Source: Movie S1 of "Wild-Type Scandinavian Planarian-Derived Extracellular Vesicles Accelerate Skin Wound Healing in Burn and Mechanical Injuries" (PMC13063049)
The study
The authors collect wild-type planarian flatworms from a park pond in Malmö, Sweden, keep them in culture, isolate extracellular vesicles from them, and test what these vesicles do in wound models (chicken embryo membrane and human 3D skin).

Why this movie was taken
It is part of the basic description of the worms, before any vesicles are isolated. One worm is cut under the microscope into a head part and a tail part (the paper describes this as splitting along the anterior-posterior axis), and the pieces are followed for 20 days. The worms are wild type and untreated apart from the cut; the species is not given. No stain or fluorescent marker is described, so the blue-green colour should not be read as a signal. Worms are kept in Montjuïc water (a dilute salt solution) at room temperature. Single panel; a "Day" label is printed in some frames. The film appears to be edited from separate recordings, so magnification and time steps may change. No scale is given.

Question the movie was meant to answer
What happens to each piece of the worm, in movement and in form, in the days after the cut?

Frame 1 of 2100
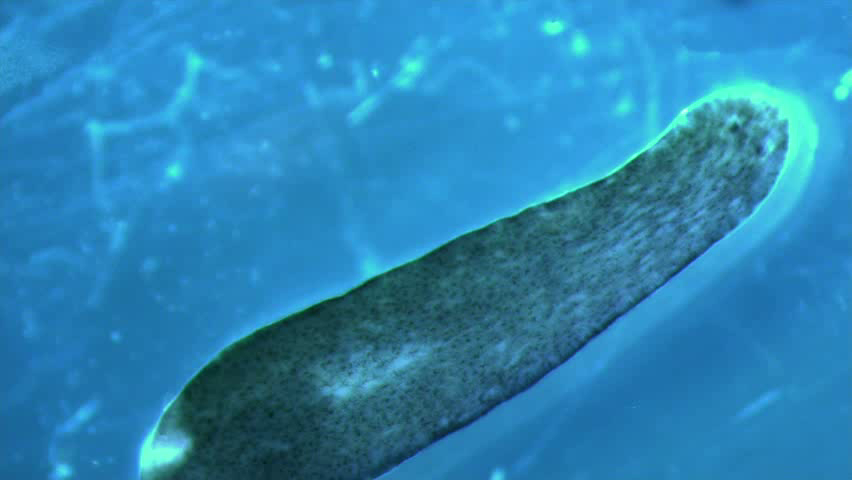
The animal is a free-living planarian, a soft flatworm with no body cavity or blood system. A ciliated epidermis covers layers of body-wall muscle and a parenchyma packed with cells; known planarians glide by beating ventral cilia on secreted mucus, while muscle bends, stretches and shortens the body. A brain in the head connects to two ventral nerve cords, and a branched gut opens through a muscular pharynx. From other planarians, neoblasts, the dividing adult stem cells, supply new tissue, and muscle cells carry positional signals, including Wnt activity high toward the tail, that tell a fragment which end to rebuild.

The cut will test both systems: whether a tail piece can move without the brain, and whether each piece can close its wound, form a blastema and remodel what remains into a proportioned worm.

For now the visible body is elongated, with a continuous, smooth margin and no open wound, consistent with an uncut worm, although its far end runs partly out of the view. Dense natural pigment darkens the tissue. The narrower, paler end carries two dark specks side by side, at least one bordered by a clear patch, as expected for planarian eyes with their pigment cups, so this end is probably the head. The paler midline streak lies toward the opposite end, where the pharynx would fit. A single frame cannot show whether the worm is gliding.

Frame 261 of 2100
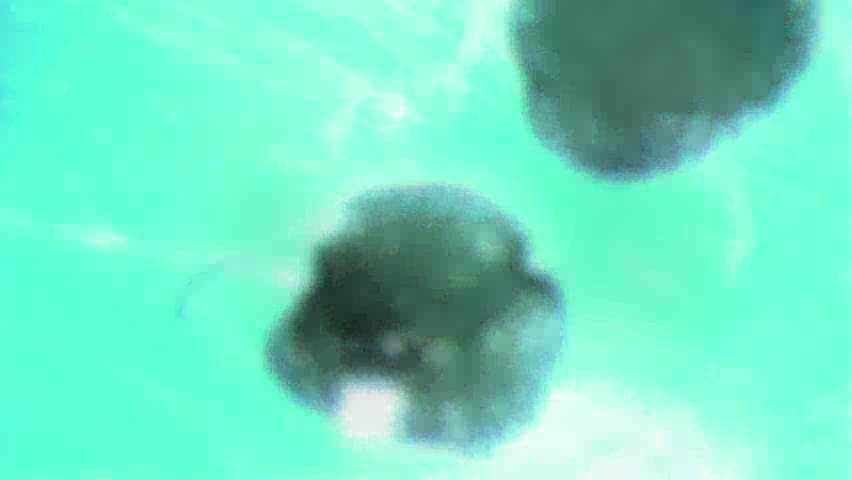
The blade cuts the worm crosswise between its eyes and the pale midline streak, severing body wall, parenchyma and gut, and presumably both nerve cords, so the tail piece now lacks the brain. Just before the cut the eye-bearing end swings to one side; beside the blade it shortens and broadens, probably as longitudinal muscle contracts.

On Day 1 the cut faces are straight and blunt. The tail piece first stretches its far tip away and then draws it back, while the head piece's far end pulls in toward its cut face. By Day 2 both pieces are short and rounded. One carries a clear-patched eye near one end and a notch at the other, so it is the head piece; the other, tapered piece is the tail by elimination, and its notch also lies opposite its tapered end. Both notches therefore fit cut edges drawn inward by muscle, although folding could add to them. In other planarians, body-wall muscle shrinks the wound soon after amputation and epidermal cells spread thinly over it, while neoblasts divide more; none of those cell events is resolved here.

Both fragments still have working muscle. Within the Day 2 footage the head piece's visible outline shortens by about a quarter, and the tail piece goes from roughly triangular to lobed. The tail does this without the brain, probably using the nerve cords and peripheral nerve net it retains. Paler rims are not evidence of blastemas.

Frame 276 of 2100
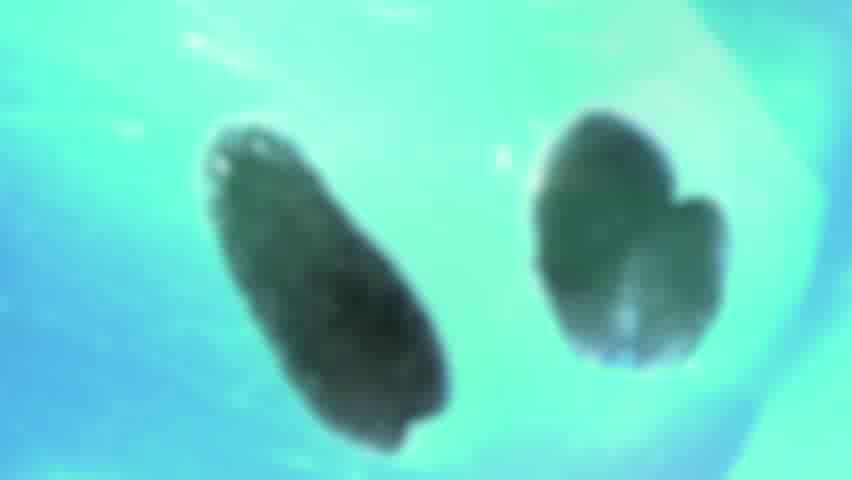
The two fragments are now in different muscular states: the head piece is stretched into a long, tapering body, while the tail piece stays short and broad with a cleft margin. The film dissolves from one recording to another here, so this is not a rapid change of shape, and I cannot tell how much time passed. The long body is probably the head piece, because two paired bright spots at its narrow end match the clear-patched eyes of the uncut worm, and its single indentation lies at the other end, as in the head piece of Day 2.

Elongation probably reflects relaxed longitudinal muscle with circular muscle tone. The head piece's indentation fits a cut face drawn inward by muscle. The compact tail piece may be contracted or partly folded, with one lobe set off from the rest, so its cleft could be a fold as well as a wound.

The tail piece has a paler margin and streak, possibly thin or less pigmented tissue, but this does not establish a blastema.

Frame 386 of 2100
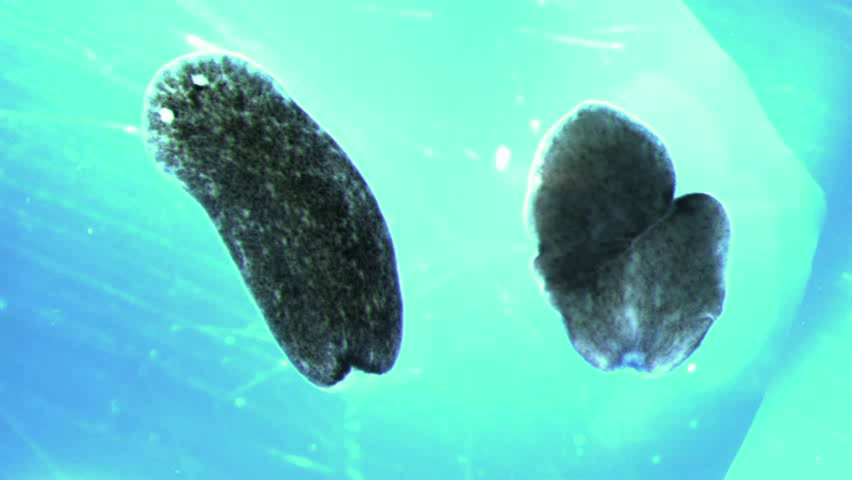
By Day 3 the head piece is travelling and steering on its own, while the tail piece stays where it is. The two pale spots near the long fragment's leading end keep their spacing and ride with the tissue, so they are almost certainly eyes, showing as pigment-free patches. They are probably the original eyes, since in other planarians new ones usually take longer to appear.

The head piece advances eyes first, bends into a gentle curve, and its trailing end follows at nearly constant body length. With no obvious waves of contraction, this fits ciliary gliding steered by muscle under brain control, though cilia are not resolved. The notch persists at the rear, where the cut should be, with no distinct pale blastema.

The tail piece keeps its outline. Its sharp crease now favours folding over a drawn-in wound. Stillness here may reflect brain loss, but it changed shape on Day 2, so it is not paralysed.

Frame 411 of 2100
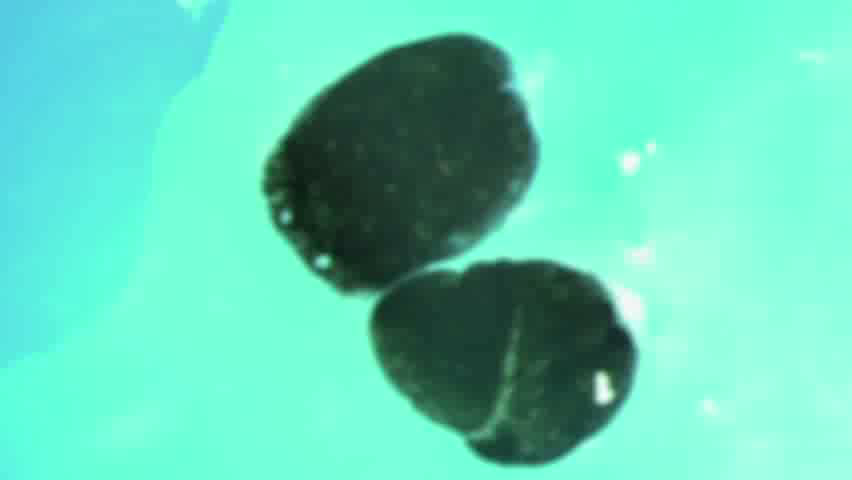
The head fragment is now contracted: it is short and broad rather than stretched for travel, probably because its longitudinal muscle has shortened. The film dissolves into another recording here, so neither the speed of this change nor the elapsed time can be read, but the changed proportions cannot come from magnification alone. The paired pale spots recur at one end, which strengthens their identification as the head's original eyes. An indentation remains at the opposite end, where the cut should be, so the rear has not regained a smooth, tapered outline.

The tail fragment is still compact and creased, now with a pale line across it that is probably the edge of a fold. That the crease recurs suggests lasting muscle tone or uneven wound contraction. Its single bright patch resembles the glare nearby and is not evidence of a new eye. The fragments lie almost touching, but they may have been repositioned, so this does not show that the tail moved. The darker, blurrier image could hide a thin blastema.

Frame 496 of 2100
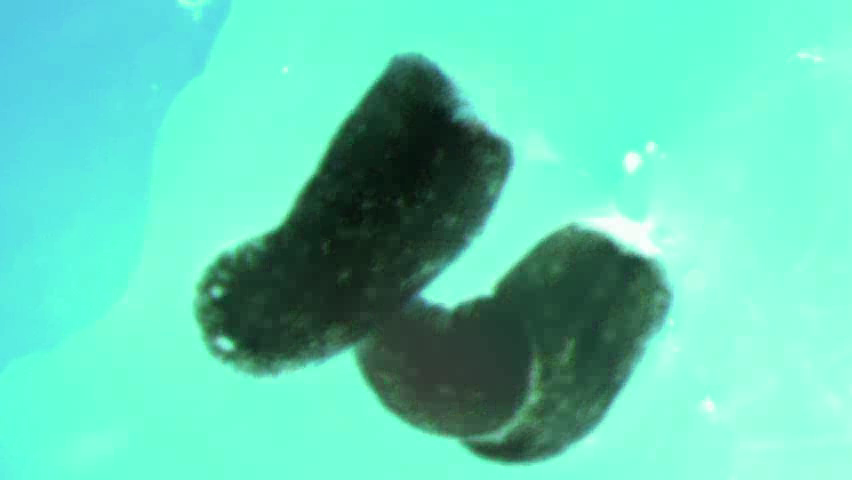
On Day 4 the head fragment lengthens from a compact oval into an elongated body. The eye-bearing end narrows, pushes out first and then swings to one side, while the notched rear stays almost in place. This is extension against a held rear rather than gliding of the whole piece. It probably comes from longitudinal muscle relaxing while circular and dorsoventral fibres squeeze the tissue forward, with unequal tone on the two sides bending the head.

The tail fragment moves too, as it did on Day 2, so its stillness on Day 3 was a pause rather than a lasting loss. Its part beyond the crease stretches away from the fold and opens the body into a bent shape, while the lobe touching the head barely shifts. Dragging by the head is therefore unlikely, and local nerve cords probably suffice to drive this muscle. The crease persists, again favouring folding.

Frayed, paler tissue lines the head fragment's rear notch. It could be an early, unpigmented blastema or merely thin wound tissue; the tail piece shows no new eyes.

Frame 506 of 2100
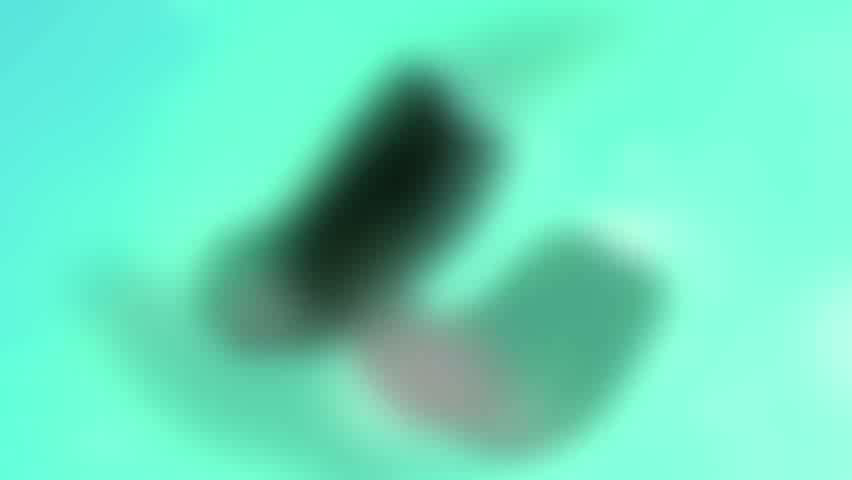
Neither fragment visibly changes its form or behaviour here. The film blurs and dissolves into another recording, so the tail fragment's fading is not loss of pigment or tissue breakdown, and the head fragment's dark core is probably where bodies from the two recordings overlap. Both outgoing outlines stay in place while they fade: the head fragment remains extended and the tail fragment bent, so the muscle activity seen on Day 4 cannot be followed further.

The faint incoming shapes, one running diagonally through the head fragment's position and one curving below its eye end, suggest that at least one piece is longer and slimmer in the next recording. That would fit relaxed longitudinal muscle, but I cannot tell which fragment is which, how much time has passed, or whether remodelling has contributed. The eyes, the rear notch and its frayed pale edge are all lost in the blur, so the question of an early blastema stays open.

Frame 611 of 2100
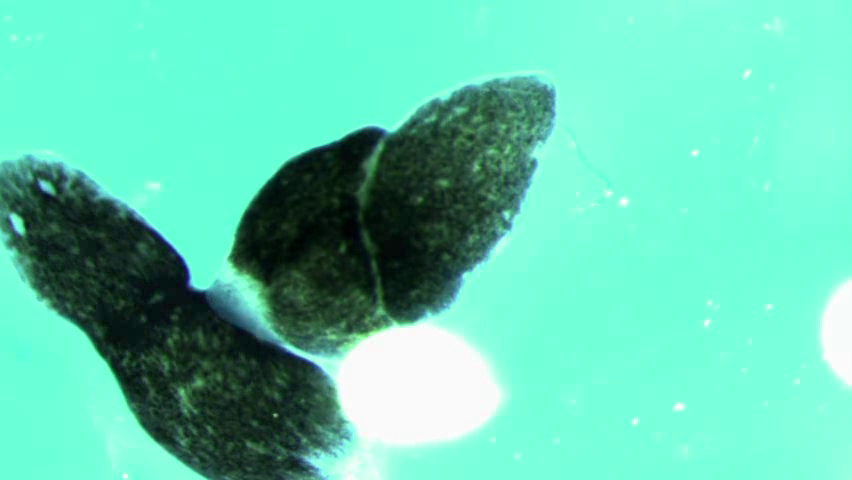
By Day 5 the brain-bearing head fragment bends, straightens and moves ahead, while the tail fragment only shortens in place. The head fragment starts long and curved. Its front broadens and bends sharply behind the eyes, then straightens and advances eyes first. Its rear draws up behind as the trunk thickens, so longitudinal muscle is probably pulling the back forward, perhaps with ciliary thrust. The dark kink behind the head is sharpest during the bend and softens on straightening, which suggests folded tissue rather than a wound.

The tail fragment's long, thin tip retracts steadily into a blunt lobe while its opposite end barely shifts. Muscle there still shortens without the original brain, but this piece does not travel. Its crease persists.

The head's frayed rear edge could include a thin posterior blastema. Pale material at the tail fragment's end nearest the head changes brightness as the head fragment moves, so it could be glare rather than blastema. The tail fragment shows no new eyes.

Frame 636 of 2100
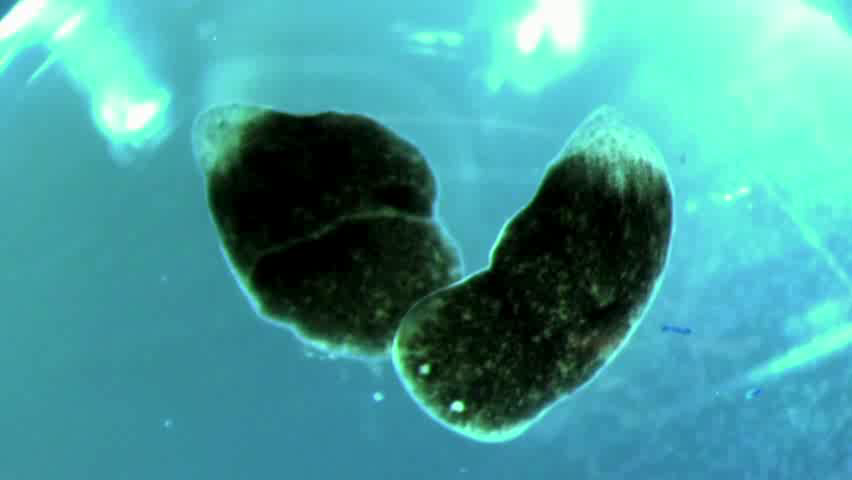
Both fragments now carry a pale, translucent cap of new tissue, the clearest evidence so far of blastemas. In the head fragment it sits opposite the original eyes, where the notched rear has become a convex, tapering end. In the tail fragment it caps the lobe on the presumed cut side of the crease. Each cap has its own outline, so glare alone is unlikely, and my Day 5 doubt about pale material at this piece's cut end now looks too cautious.

In other planarians, neoblast descendants build such tissue before pigment cells fill it, with Wnt signalling favouring a tail at rear-facing wounds and its inhibition allowing a head at front-facing ones. The dark streaks reaching into the head fragment's cap may be old tissue or pigment cells entering it.

The tail fragment's cap shows no pair of eyes; a faint speck in it cannot be judged in this still-sharpening picture. The film dissolves into another recording with no day printed, so growth rate and posture change cannot be read.

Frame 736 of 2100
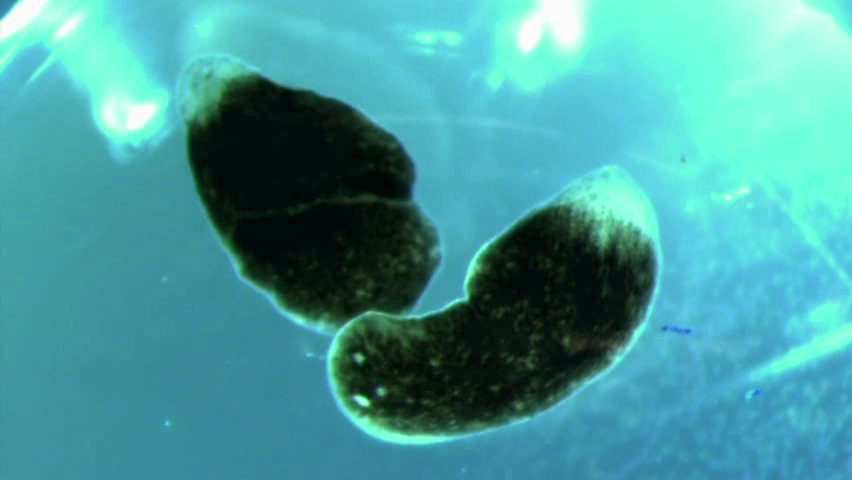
On Day 6 the tail fragment starts to travel, and it leads with its new tissue. The pale cap, the crease and the rear all shift steadily in the cap's direction, with the cap gaining most, so the piece both glides and lengthens. It keeps advancing while a gap opens between the fragments, so pushing by the head fragment is unlikely. This revises my Day 5 picture of a tail piece that only shortens in place. Moving cap first fits a front-facing blastema on old tissue that has kept its polarity; headless pieces of another planarian still make directed movements (PMC9482365). It does not show that a new brain is working.

The head fragment advances eyes first and its capped rear follows. It then curves around the tail fragment, its inner side indenting, probably as longitudinal muscle shortens there. The extra spot beside the old eyes is a stationary particle the head has moved over.

Both caps stay pale. The tail fragment's cap carries one dark speck beside a small clear dot that rides with the tissue, the same arrangement as the original eyes, so it is probably a new eye forming. Its partner is not clearly resolved. In another planarian, eyespots likewise become visible within six days, while the blastema is still unpigmented (PMC4969599).

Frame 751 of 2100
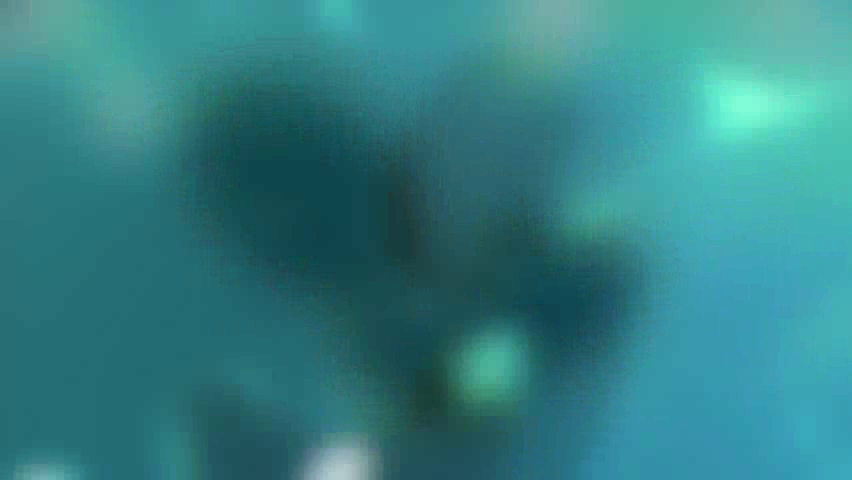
Neither fragment visibly changes its form or behaviour here. The film blurs and dissolves into another recording, and both outgoing bodies hold their Day 6 positions as they fade, with the tail fragment compact and the head fragment still curved beside it. Their paling is therefore not loss of pigment or tissue breakdown, and the bright patch that grows over the head fragment's trunk belongs to the incoming picture, probably glare, rather than to a new blastema or an opening in the body.

The head fragment's pale cap stays recognisable longest because it lacks the dense pigment of the old tissue, but its fading says nothing about growth or repigmentation. Vague dark areas are coming in, one of them beyond the head fragment's eye end, yet I cannot assign them to either piece or read a posture. Whether the tail fragment keeps travelling, and whether the speck in its front-facing blastema becomes one of a pair of eyes, must wait for the next clear recording.

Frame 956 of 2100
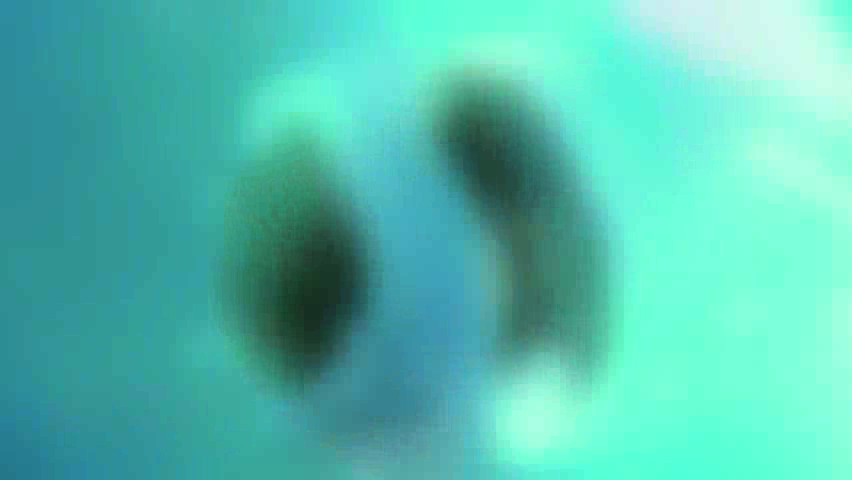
The tail fragment has rebuilt a pair of eyes: on Day 7 two small clear patches, each with a dark speck, sit side by side in its rounded, translucent cap. If Day 1 is the day of the cut, this is six days later, in line with another planarian whose eyespots appear within six days in unpigmented blastema (PMC4969599). In other planarians, neoblast-derived progenitors build them from photoreceptor neurons and pigment cups. The pair sits about two fifths as far apart as the head fragment's original eyes.

Both blastemas have become tapering outgrowths by Day 8, though extension could exaggerate their length. In the tail fragment the eye pair lies in a narrow cone, with fine dark specks behind it that probably belong to pigment cells entering from old tissue. The head fragment's new end remains pale opposite its original eyes, with dark streaks reaching into its base.

On Day 7 the head fragment swings its front and straightens from a deep bend, while the tail fragment stays in place, so its travel is intermittent and new eyes do not by themselves set it moving. On Day 8 the head fragment shortens slightly, and the tail fragment's cone leans toward it. Muscle at the base, or new muscle inside, could bend the cone.

The tail's crease persists. The closing blur is another dissolve, so the fading caps are not regressing.

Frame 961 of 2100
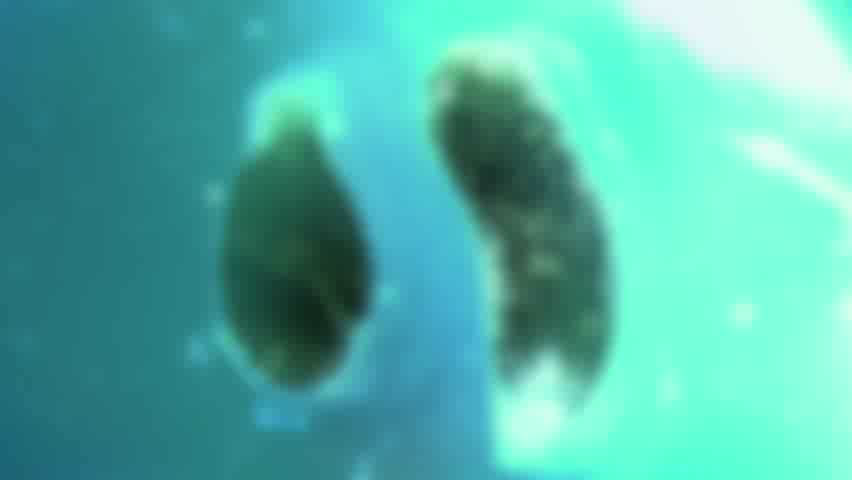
Both fragments keep their rebuilt ends in this new recording, which supports my reading that the fading at the end of Day 8 was a dissolve and not regression. No day is printed and neither piece visibly moves as the picture sharpens, so elapsed time and rate of growth cannot be read.

The tail fragment is teardrop-shaped, narrowing toward its pale outgrowth. Body tone lightens gradually into the base of the cone instead of stopping at a sharp border, which could mean pigment cells are entering the new tissue, or simply that the tissue thins there. The crease near its broad end persists; the eye pair seen on Days 7 and 8 is lost in the blur, which is not evidence that it has gone.

The longer, gently curved piece is probably the head fragment. One end carries a bright patch flanked by two dark prongs, resembling its posterior blastema with old pigmented tissue along both sides, although glare exaggerates the brightness. The pale opposite end is too blurred to confirm the original eyes.

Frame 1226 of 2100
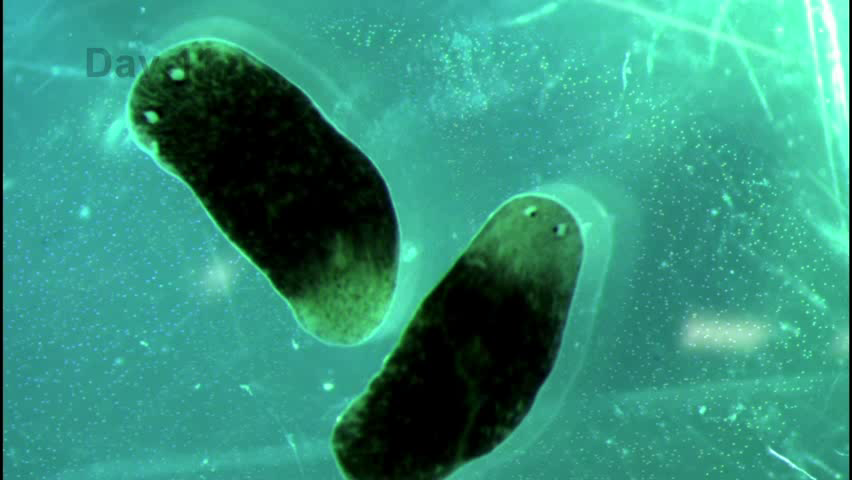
The tail fragment now moves as a worm led by its rebuilt head. Its eye pair, each eye a clear patch with a dark speck in pale, front-facing tissue, is plain on all three days. On Day 9 it creeps eyes first while the head fragment also glides forward, until its front leaves the view. On Day 10 the tail fragment holds its rear and turns its new head to one side, while the curved head fragment pushes its front out slightly. On Day 11 the tail fragment glides steadily eyes first and the head fragment swings and edges forward. A new brain may be steering, but this piece already travelled on Day 6, when at most one forming eye was visible.

The new eyes lie about half as far apart as the originals on Day 9 and about seven tenths on Day 11. The new head may be widening, although stretch and tilt also alter this ratio.

The tail's crease, still sharp on Days 9 and 10, no longer divides the body on Day 11, so it has probably unfolded, though the dark exposure could hide it. The head fragment's rear is now broad, rounded and finely speckled, consistent with pigment cells filling the new tail. Its pointed Day 10 shape suggests posture affects this outline.

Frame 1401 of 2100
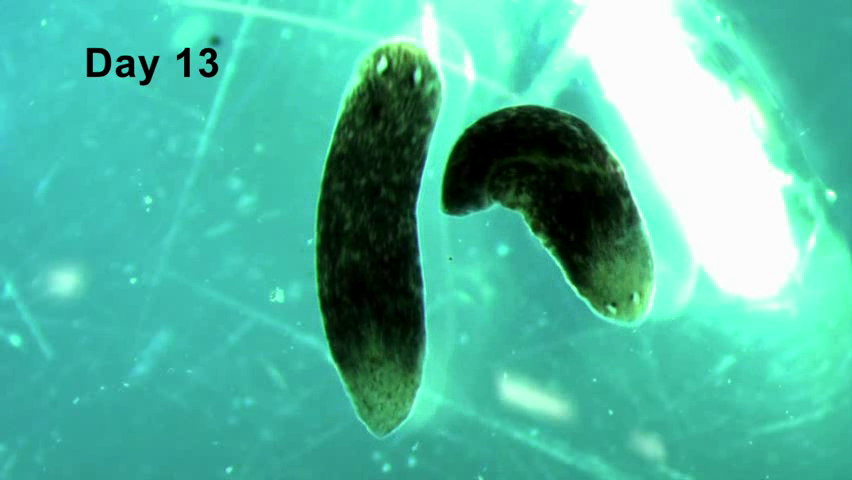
Both fragments now work as complete worms, each with a front that leads and a rear that follows, while their new ends are still filling in. On Day 12 the tail fragment's rebuilt head slides along the head fragment's new tail. Its eyes move forward well ahead of its rear as the body straightens, so it is extending as well as creeping. The head fragment stays curved and swings its front. On Day 13 it lengthens and slims, pushing its eyes forward from a nearly held rear, probably by circular muscle squeezing as longitudinal muscle relaxes. The tail fragment stays hooked and only stretches its head slightly.

Graded, speckled pigment at the base of both new ends fits pigment cells accumulating there, but changing exposure prevents a rate estimate. The head fragment's new tail is pointed again, again partly posture.

A fine pale line marks the tail fragment's trunk on both days, so my view that its crease had unfolded may be premature, although a gut branch or bending fold could look similar.

